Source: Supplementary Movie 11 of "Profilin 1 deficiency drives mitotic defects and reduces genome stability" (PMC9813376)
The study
Profilin 1 is a small actin-binding protein. The authors lower or remove it in cultured human and mouse cells, and make a knock-in mouse carrying a Pfn1 loss-of-function mutation (c.318_321del) first found in bone tumours of patients with Paget's disease, to ask what it does in dividing cells.

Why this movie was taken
It shows fibroblasts from 14.5-day mouse embryos heterozygous for the mutation; Supplementary Movie 10 is the wild-type counterpart. The cells were not synchronised. Single panel, grey phase contrast, no fluorescent marker, 20x objective, one image every 2 min for about 16 h (the printed clock appears to end near 15 h 22 min), played back at 10 frames per second. The clock at top left reads hours:minutes:seconds:milliseconds. No scale bar is visible. Yellow arrowheads, white arrowheads and an asterisk were added by the authors to point out particular cells.

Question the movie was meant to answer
How do heterozygous mutant fibroblasts change shape and divide over time, and what becomes of the marked cells?

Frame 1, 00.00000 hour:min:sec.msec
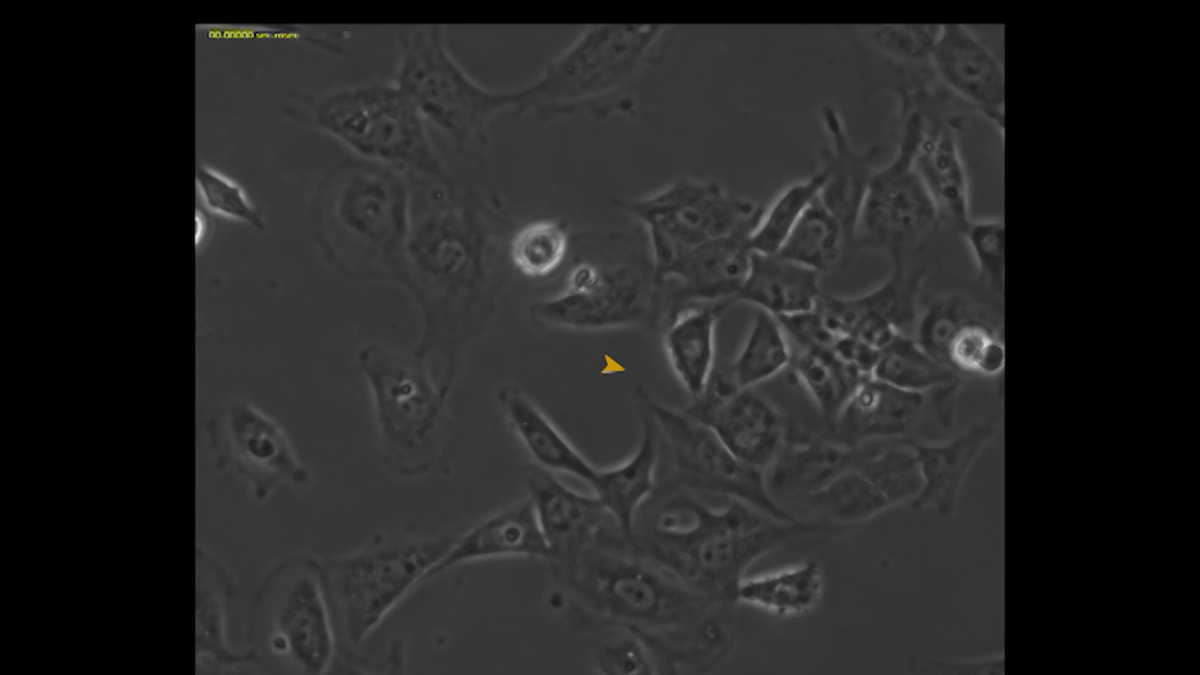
These are primary mouse embryo fibroblasts, which crawl and spread on an adhesive surface using a continually rebuilt actin cytoskeleton. Profilin 1 binds actin monomers, promotes their recharging with ATP and feeds them to formins and Ena/VASP proteins, which extend filaments. To divide, a fibroblast loosens its adhesions and rounds up under a stiffened actin cortex. An actin-myosin ring then pinches it in two, and the daughters respread and crawl apart before the last bridge is cut. These cells keep one normal Pfn1 allele, so the movie asks whether a probably reduced profilin supply can sustain that sequence.

At the start, most cells are in interphase: flat, with thin lamellae or tapered processes, and many show an intact nucleus with dark nucleoli. They form a loose network on the left and a crowded patch on the right, where some contain dark, vesicle-like bodies. A few cells are rounded and refract strongly, one beside the left-hand group and another near the right margin with a dark round body against it. Either could be mitotic, poorly attached or dying; only their later behaviour can tell. The arrowhead lies in open space, pointing toward a compact triangular cell at the patch's edge, probably the one to follow. No furrow is evident yet.

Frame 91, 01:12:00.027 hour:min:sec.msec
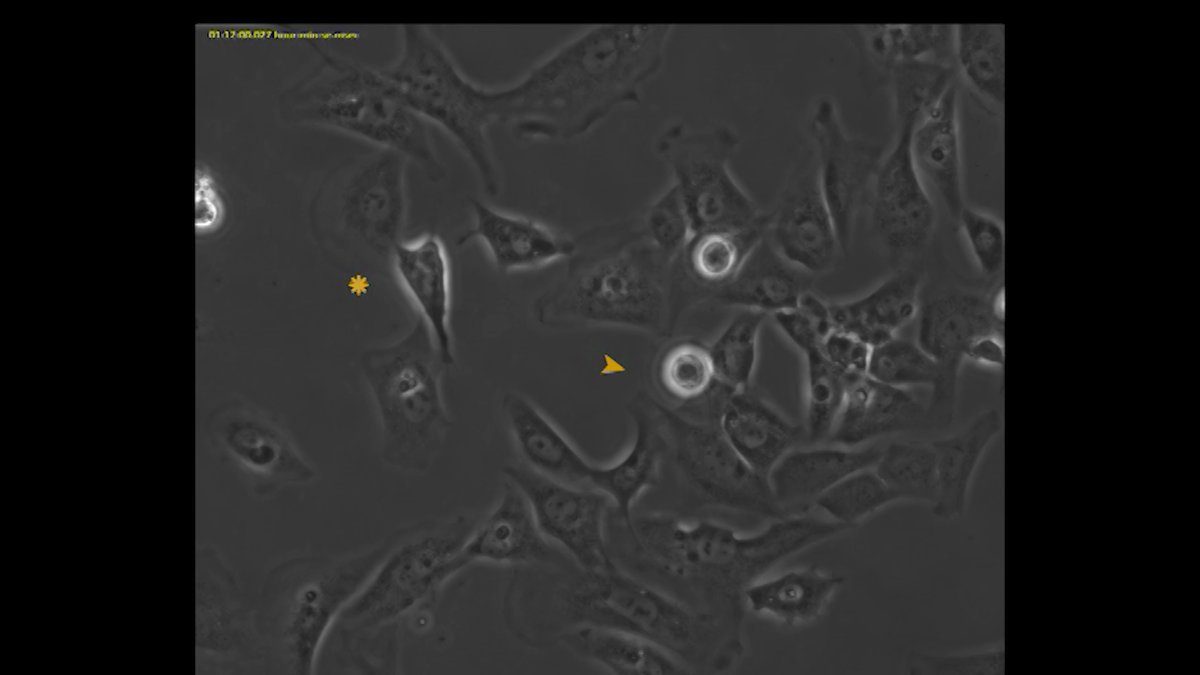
The cell at the arrowhead has entered what is very probably mitosis. It pulls in its edges and becomes a tight, highly refractile sphere within about 12 min, then stays spherical for the next hour. A spindle-shaped neighbour in the same patch follows, rounding by about 24 min and also staying round. Rounding this fast implies adhesion release and cortical tension, helped by swelling, so these heterozygous cells can still build a contractile cortex. Neither cell shows a furrow. An hour is long but not clearly abnormal for fibroblasts; they may be aligning chromosomes or held by the spindle checkpoint, though phase contrast resolves no clear metaphase plate.

The cell by the asterisk has just retracted from a broad sheet into a narrow wedge, perhaps the start of rounding. The sphere beside the left-hand group has respread as one cell without visibly dividing, which argues against death. A cell at the left margin has become bright and lobed; its fate is unclear.

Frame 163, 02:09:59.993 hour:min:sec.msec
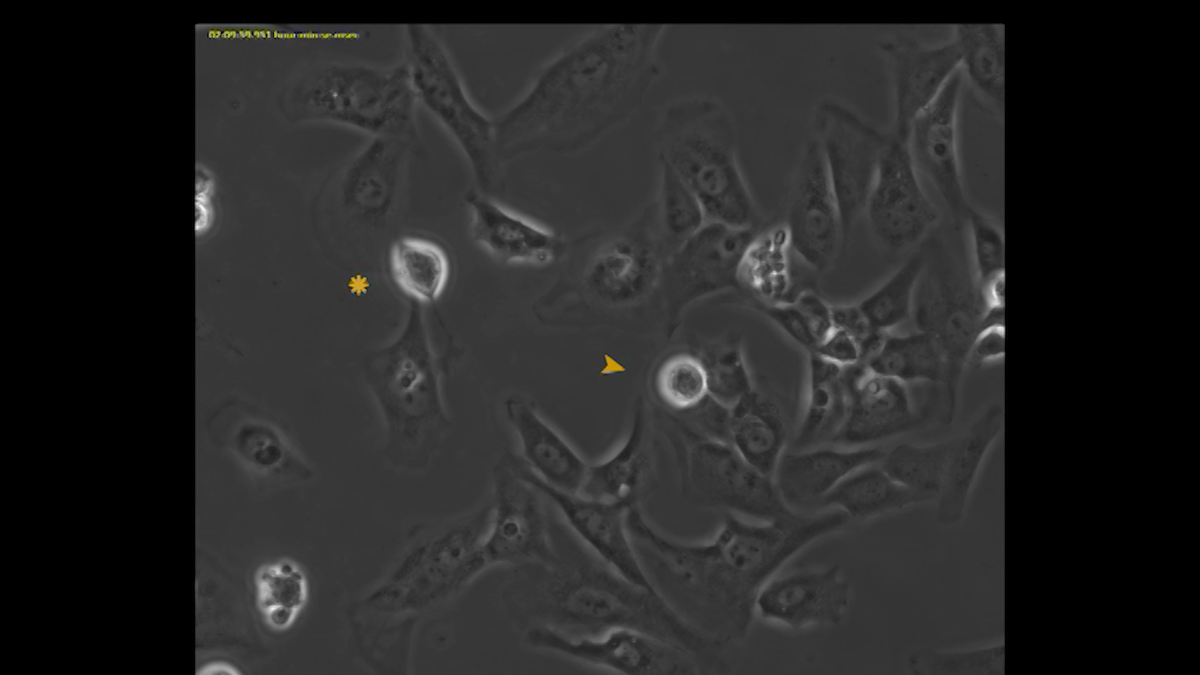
The marked fibroblast is stalled in its rounded state. The cell at the arrowhead has now stayed spherical for about two hours, with neither furrow nor respreading. That is longer than mitosis usually lasts in fibroblasts, so delayed anaphase, perhaps from spindle-checkpoint signalling, becomes more likely, although no chromosomes are resolved to prove it.

The cell by the asterisk completes its rounding within about 15 to 20 min, drawing its body into a refractile sphere while a thinning tail stays anchored toward the cell below. From about 2 h its outline becomes lemon-shaped along that tail. This could be early elongation or the start of respreading; no furrow is visible.

The other rounded neighbour in the patch loses its smooth outline at about 2 h and within 10 min is a cluster of blebs, so its cortex is detaching from or rupturing beneath the membrane. Apoptosis or a disordered mitotic exit would both fit; two daughters cannot be distinguished. A refractile cell comes in from the lower edge shortly before 2 h and soon turns lobed. It may be dying, or rounding under a cortex too unstable to hold a sphere.

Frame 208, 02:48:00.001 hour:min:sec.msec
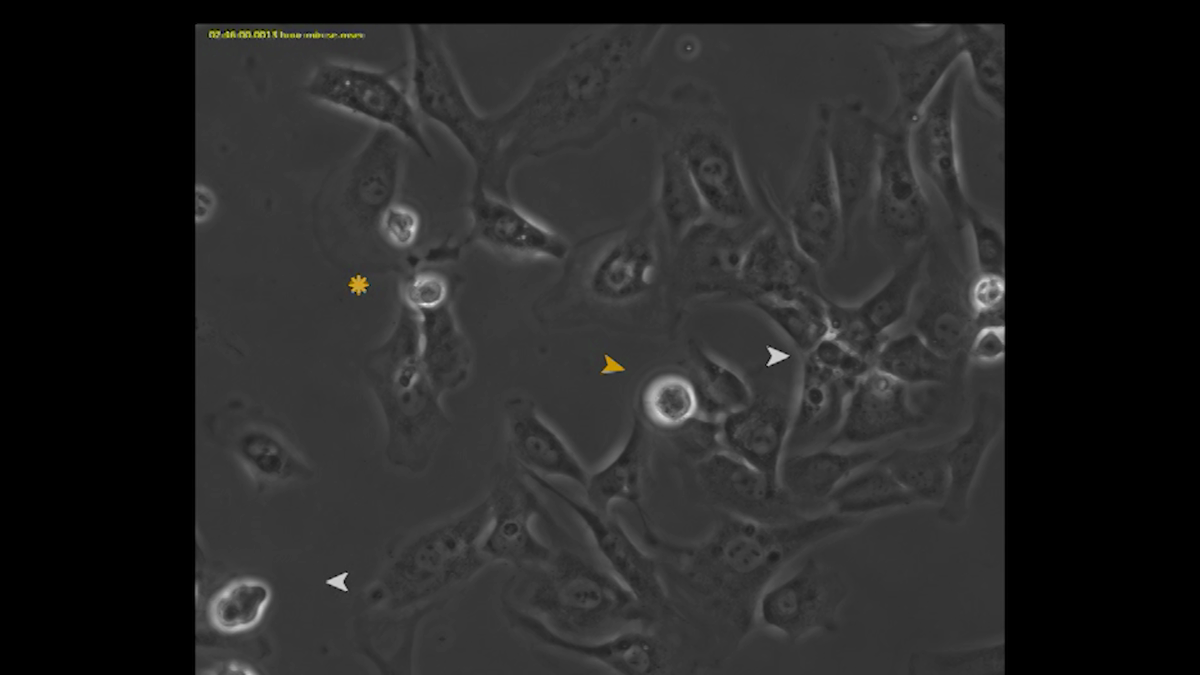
The cell by the asterisk leaves its rounded state, but in a disorderly way, and comes apart into three pieces. It stays lemon-shaped until about 2:22, pushes out dark lobes at both ends by 2:26, and by 2:34 is a chain of blebs. By 2:48 a small body lies against the sheet-like cell above, a round refractile body sits in the middle, and a third, flat piece has spread beside the cell below. Pole-to-pole elongation suits anaphase and attempted cytokinesis, but constriction acts at more than one place instead of in a single clean furrow. A tripolar division or a shed lump of cytoplasm would both fit; apoptotic fragmentation is unlikely for the piece that is already spreading.

The blebbed neighbour in the patch smooths by 2:26 and has flattened again by about 2:40. It was exiting mitosis rather than dying, and flattens as one body with no second daughter visible. The lobed cell near the lower white arrowhead regains a smooth rim before becoming lobed again, so it keeps remodelling its cortex without holding a sphere. The cell at the yellow arrowhead remains round after more than two and a half hours, strengthening the case for mitotic delay.

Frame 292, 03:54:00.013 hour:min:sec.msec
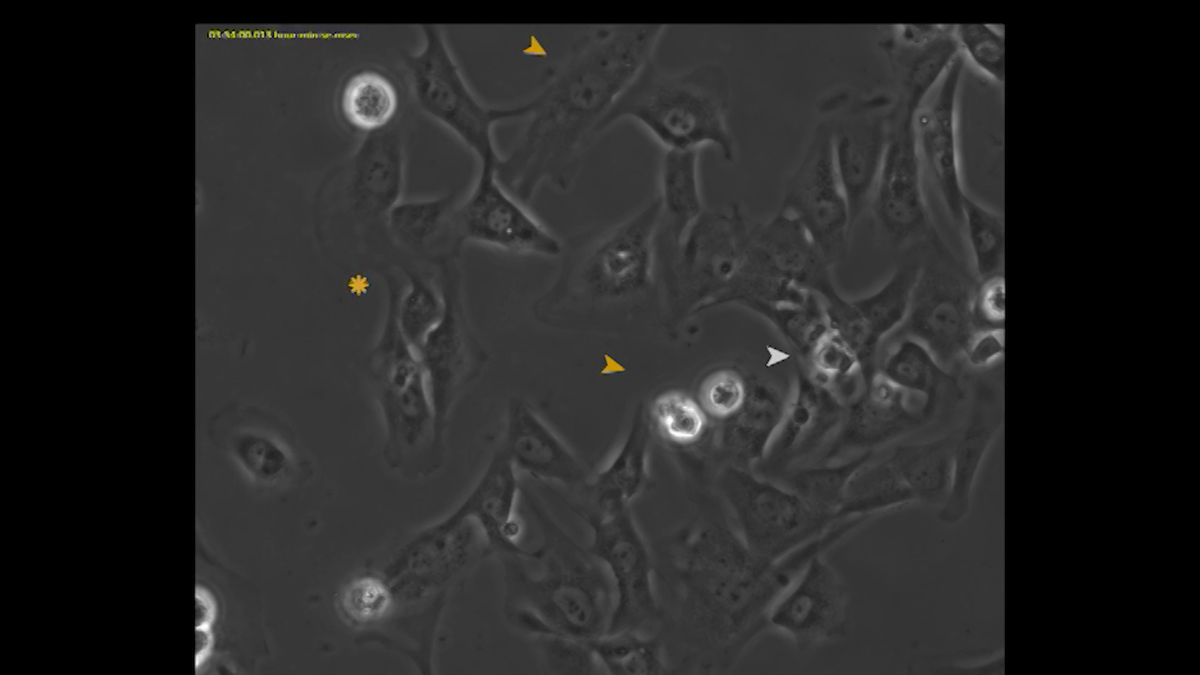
The cell by the asterisk has given three spreading products. The two small bodies do not disintegrate: both lose their bright, rounded edges by about 2:58 and spread, the upper one as a wedge beside the sheet-like cell, the middle one as a small cell with what looks like a nucleus. The third, the flat piece that settled first, remains spread beside the cell below, without a clear nucleus. Three living products argue against apoptosis and point to an abnormal, multi-site division. All three can rebuild adhesions and actin-driven edges.

The original yellow-arrowhead cell stays spherical until at least 3:34, over three hours after rounding, then becomes deeply lobed by 3:42 and uneven by 3:54. The delay has probably ended in anaphase or slippage, with poorly confined cortical contraction, though early death could look similar. The smaller sphere beside it is not its daughter: a spindle-shaped neighbour rounded there by 3:30.

The dark spindle cell at upper left rounds within about 20 min and stays spherical, so it is probably entering mitosis. The lobed cell at the lower white arrowhead slides to the left margin, never holding a smooth sphere for long. A second yellow arrowhead now marks a broad cell that is still flat.

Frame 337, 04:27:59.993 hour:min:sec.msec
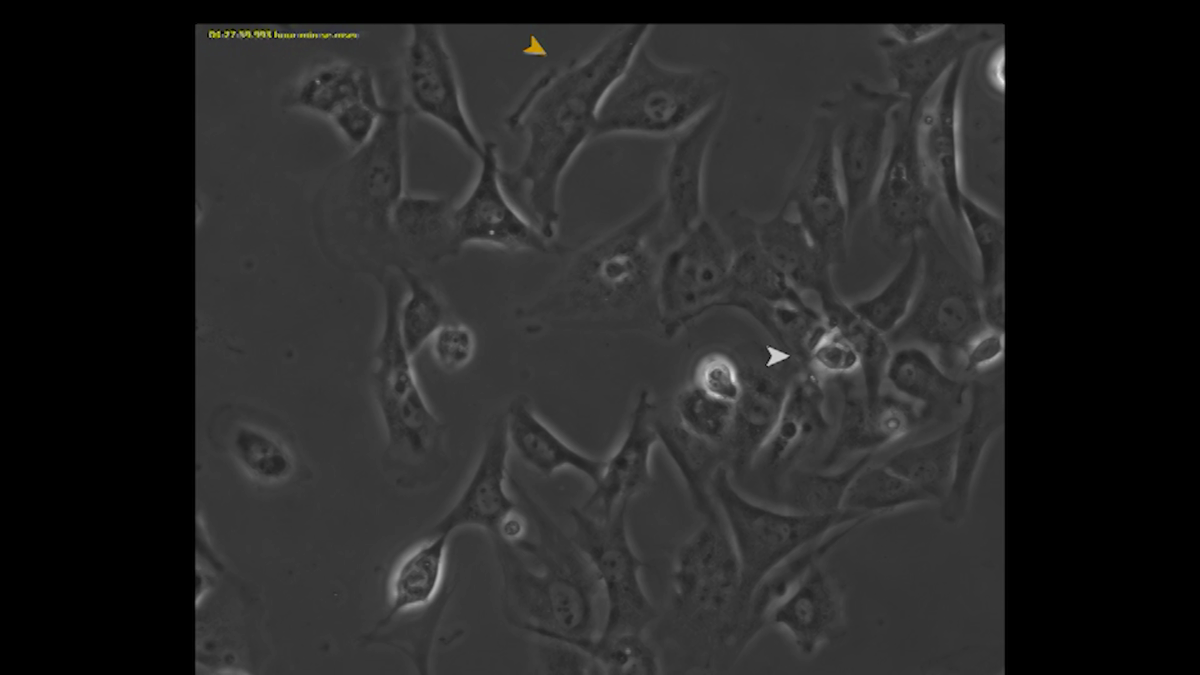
The original yellow-arrowhead cell leaves mitosis after nearly four hours, apparently without dividing. Its violent lobing is temporary: it becomes a smooth sphere again by 4:04, then flattens from 4:16 into one dark, polygonal cell, with no separate daughter visible. This weakens my early-death reading. Mitotic slippage or failed cytokinesis is likelier, and either could leave it tetraploid, although its nuclei cannot be counted. The sphere beside it only begins to elongate at about 4:24.

The upper-left cell exits much faster. It blebs at 3:58, becomes a cluster of lobes by 4:04, and by 4:28 has respread as two unequal bodies still in contact. This is probably anaphase with contraction poorly confined to the equator; whether the bodies are fully separated is unclear.

Near the asterisk, the flat third product of that division lets go again. It pulls in from 4:00, is a smooth sphere by 4:12 and a dimmer, granular one by 4:22. Rounding so soon after a division is unlikely to be a new mitosis; weak adhesion of an abnormal or anucleate daughter is a better guess. The cell at the second yellow arrowhead narrows, leaving a strand behind, perhaps as it begins to release its adhesions.

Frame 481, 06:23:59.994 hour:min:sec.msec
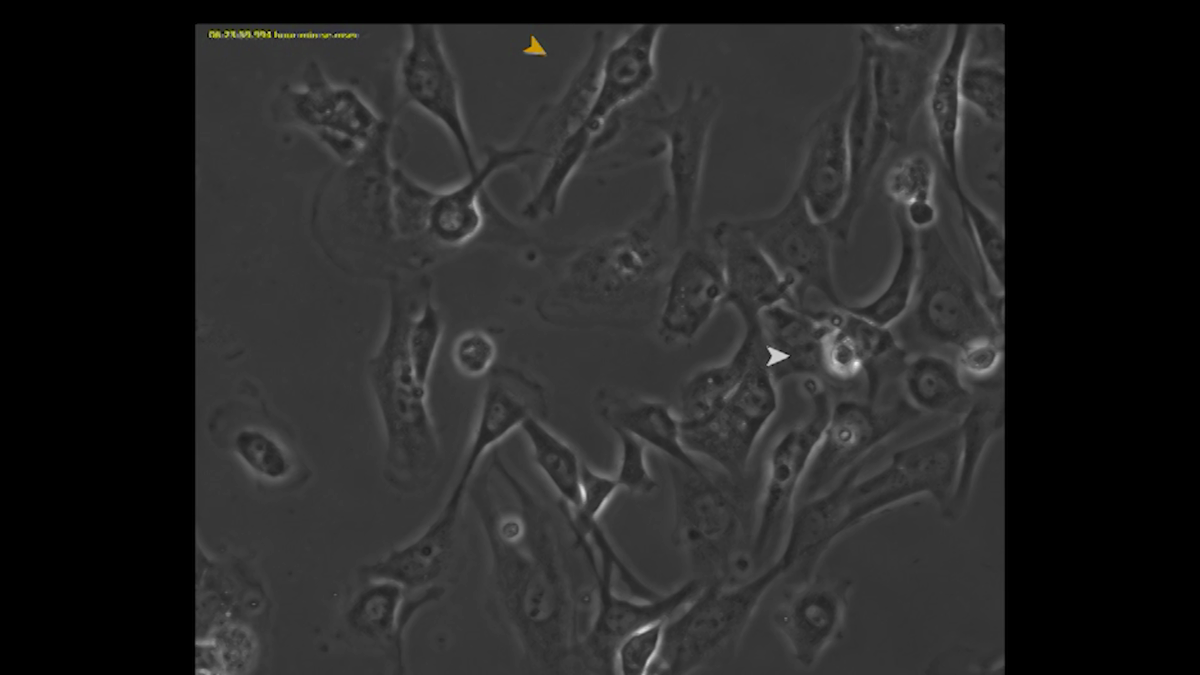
Several of these heterozygous fibroblasts go through mitosis at very different speeds. The cell at the second yellow arrowhead is still flat at 4:40, rounds by 4:48, becomes lobed by 5:26 and has respread by 5:42 as one body. The neighbour it overlies keeps its own intact nucleus throughout, so it is not a daughter. From about 6:10 the respread cell shows several pale, nucleus-like discs, so failed cytokinesis with multinucleation is likely. A broad cell at the lower edge rounds by 4:48, blebs raggedly by 5:06 and respreads by 5:45, apparently as two bodies. A spindle cell nearby becomes a lobed sphere at 5:26 and two small bodies by 5:30. Timing is often prompt; the disorder lies in cortical contraction at exit.

The sphere beside the delayed cell is slower. It stays round until about 5:30, then flattens with no second daughter visible, so the elongation I noted at 4:24 was not anaphase. The delayed cell beneath it now shows many round, nucleus-like bodies, supporting slippage or failed cytokinesis with multinucleation, although vesicles could look similar.

At upper right, another cell rounds by 5:58 and is granular and blebbed by 6:08. The white-arrowhead cell stays partly rounded and refractile.

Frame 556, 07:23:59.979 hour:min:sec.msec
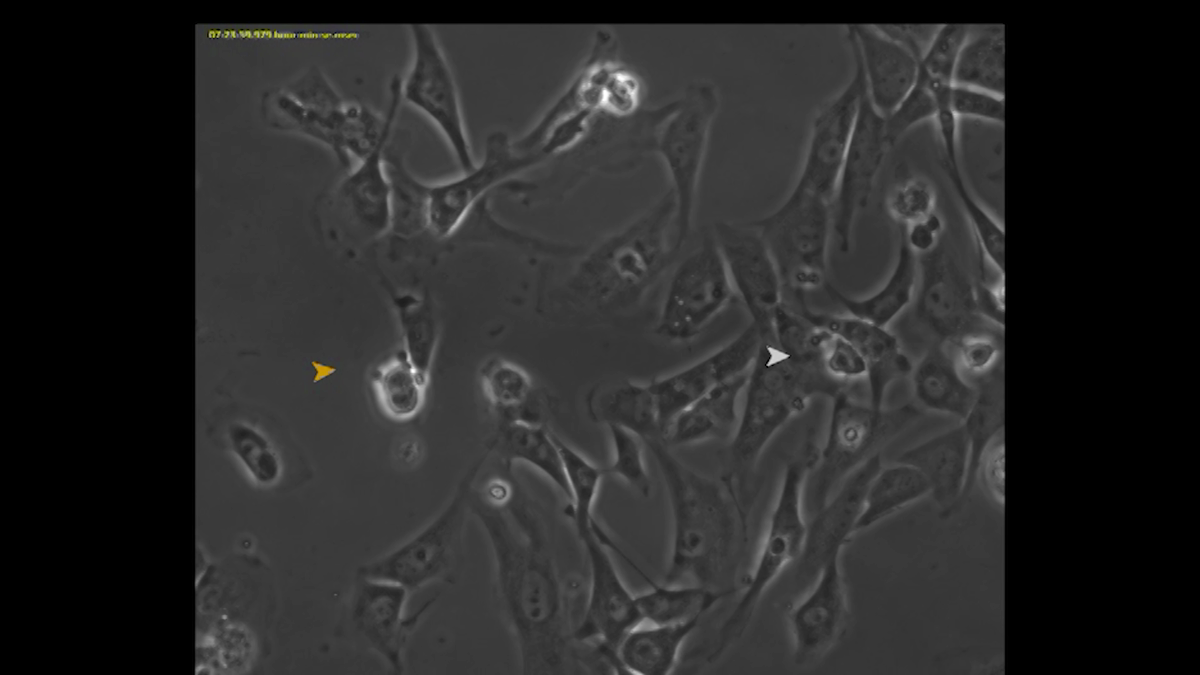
The fibroblast at upper centre runs through rounding to disordered cortical activity in about half an hour, far faster than the delayed cell. It narrows by 6:42, rounds by 6:54, is a smooth sphere at 7:04 and 7:14, then becomes a refractile cluster of lobes by 7:24. This is the nucleated neighbour of the second marked cell, which lies flat beneath it. The lobing fits anaphase with contraction spilling beyond the equator, although no furrow is resolved and only respreading will show whether it divides. As it rounds, its long tail thins at a neck and is left behind from about 7:00 as a small spindle with no visible nucleus. That piece shortens at 7:04 and elongates again by 7:14, so even a severed or nearly severed tail keeps a contractile cortex.

The newly marked left-hand cell lets go of its surface after 6:54, separating from a narrow neighbour, the middle product of the asterisk division, and is rounded and refractile by 7:24. This is probably mitotic entry; its slightly uneven rim leaves the stage uncertain.

The white-arrowhead cell dims a little but stays compact. At upper right, a granular, blebbed body has not respread over the hour, which makes death more likely there.

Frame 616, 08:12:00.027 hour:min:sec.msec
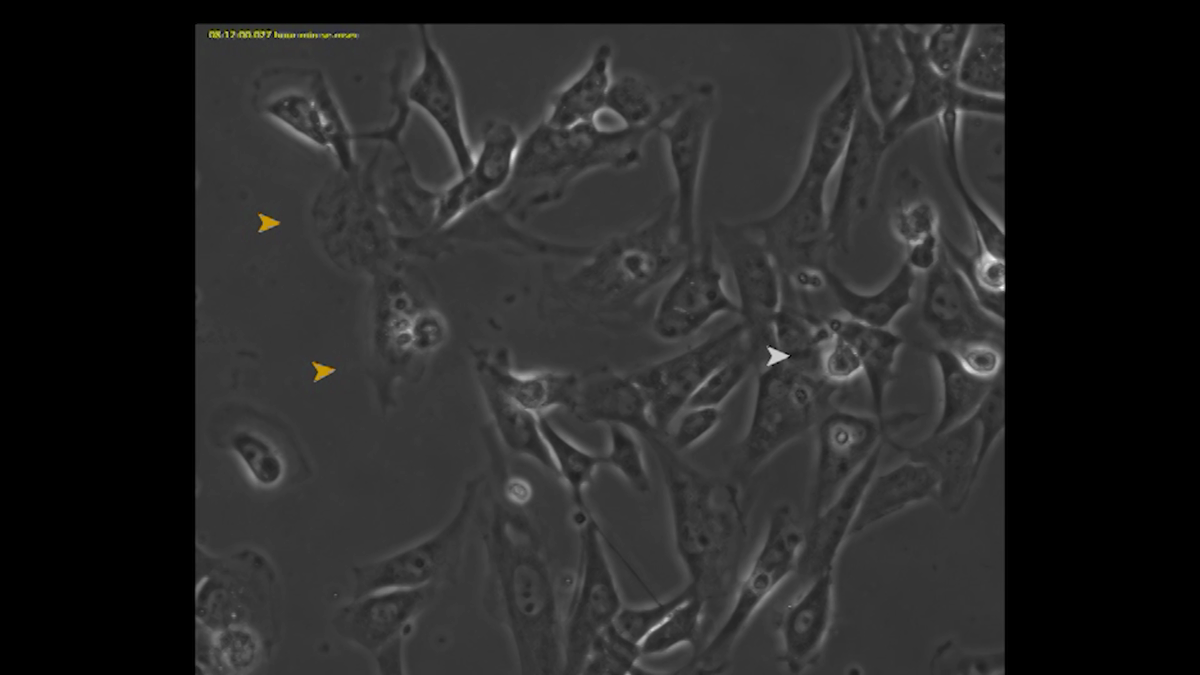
These heterozygous fibroblasts can still perform clean cytokinesis, though not uniformly. A cell at the lower edge becomes a smooth sphere by 7:40 and is two equal, rounded daughters by 7:46. They begin spreading by about 8:02, so one normal Pfn1 allele can support a properly confined contractile ring. The upper-centre cell exits more raggedly: its lobes sort into two bodies from 7:40, which respread side by side by 8:12, favouring division.

The cell at the new upper arrowhead pulls in its broad sheet after 7:20, is rounded by 7:30 to 7:40, bursts into blebs at 7:50 and flattens from 7:56 into one broad, thin sheet. Rounding, a burst of blebs and respreading without daughters make failed division likelier than simple loss of adhesion, although its nuclei are not clear enough to count. The lower marked cell blebs from 7:26 to 7:34, then elongates against its neighbour by 7:40 as one body. The small sphere beside it from 7:56 is not its daughter: the narrow neighbour shortens at 7:50, rounds and then turns dim and granular by 8:12.

The granular sphere left by the asterisk division begins to flatten after 7:30, a delayed recovery of adhesion. The white-arrowhead cell stays compact.

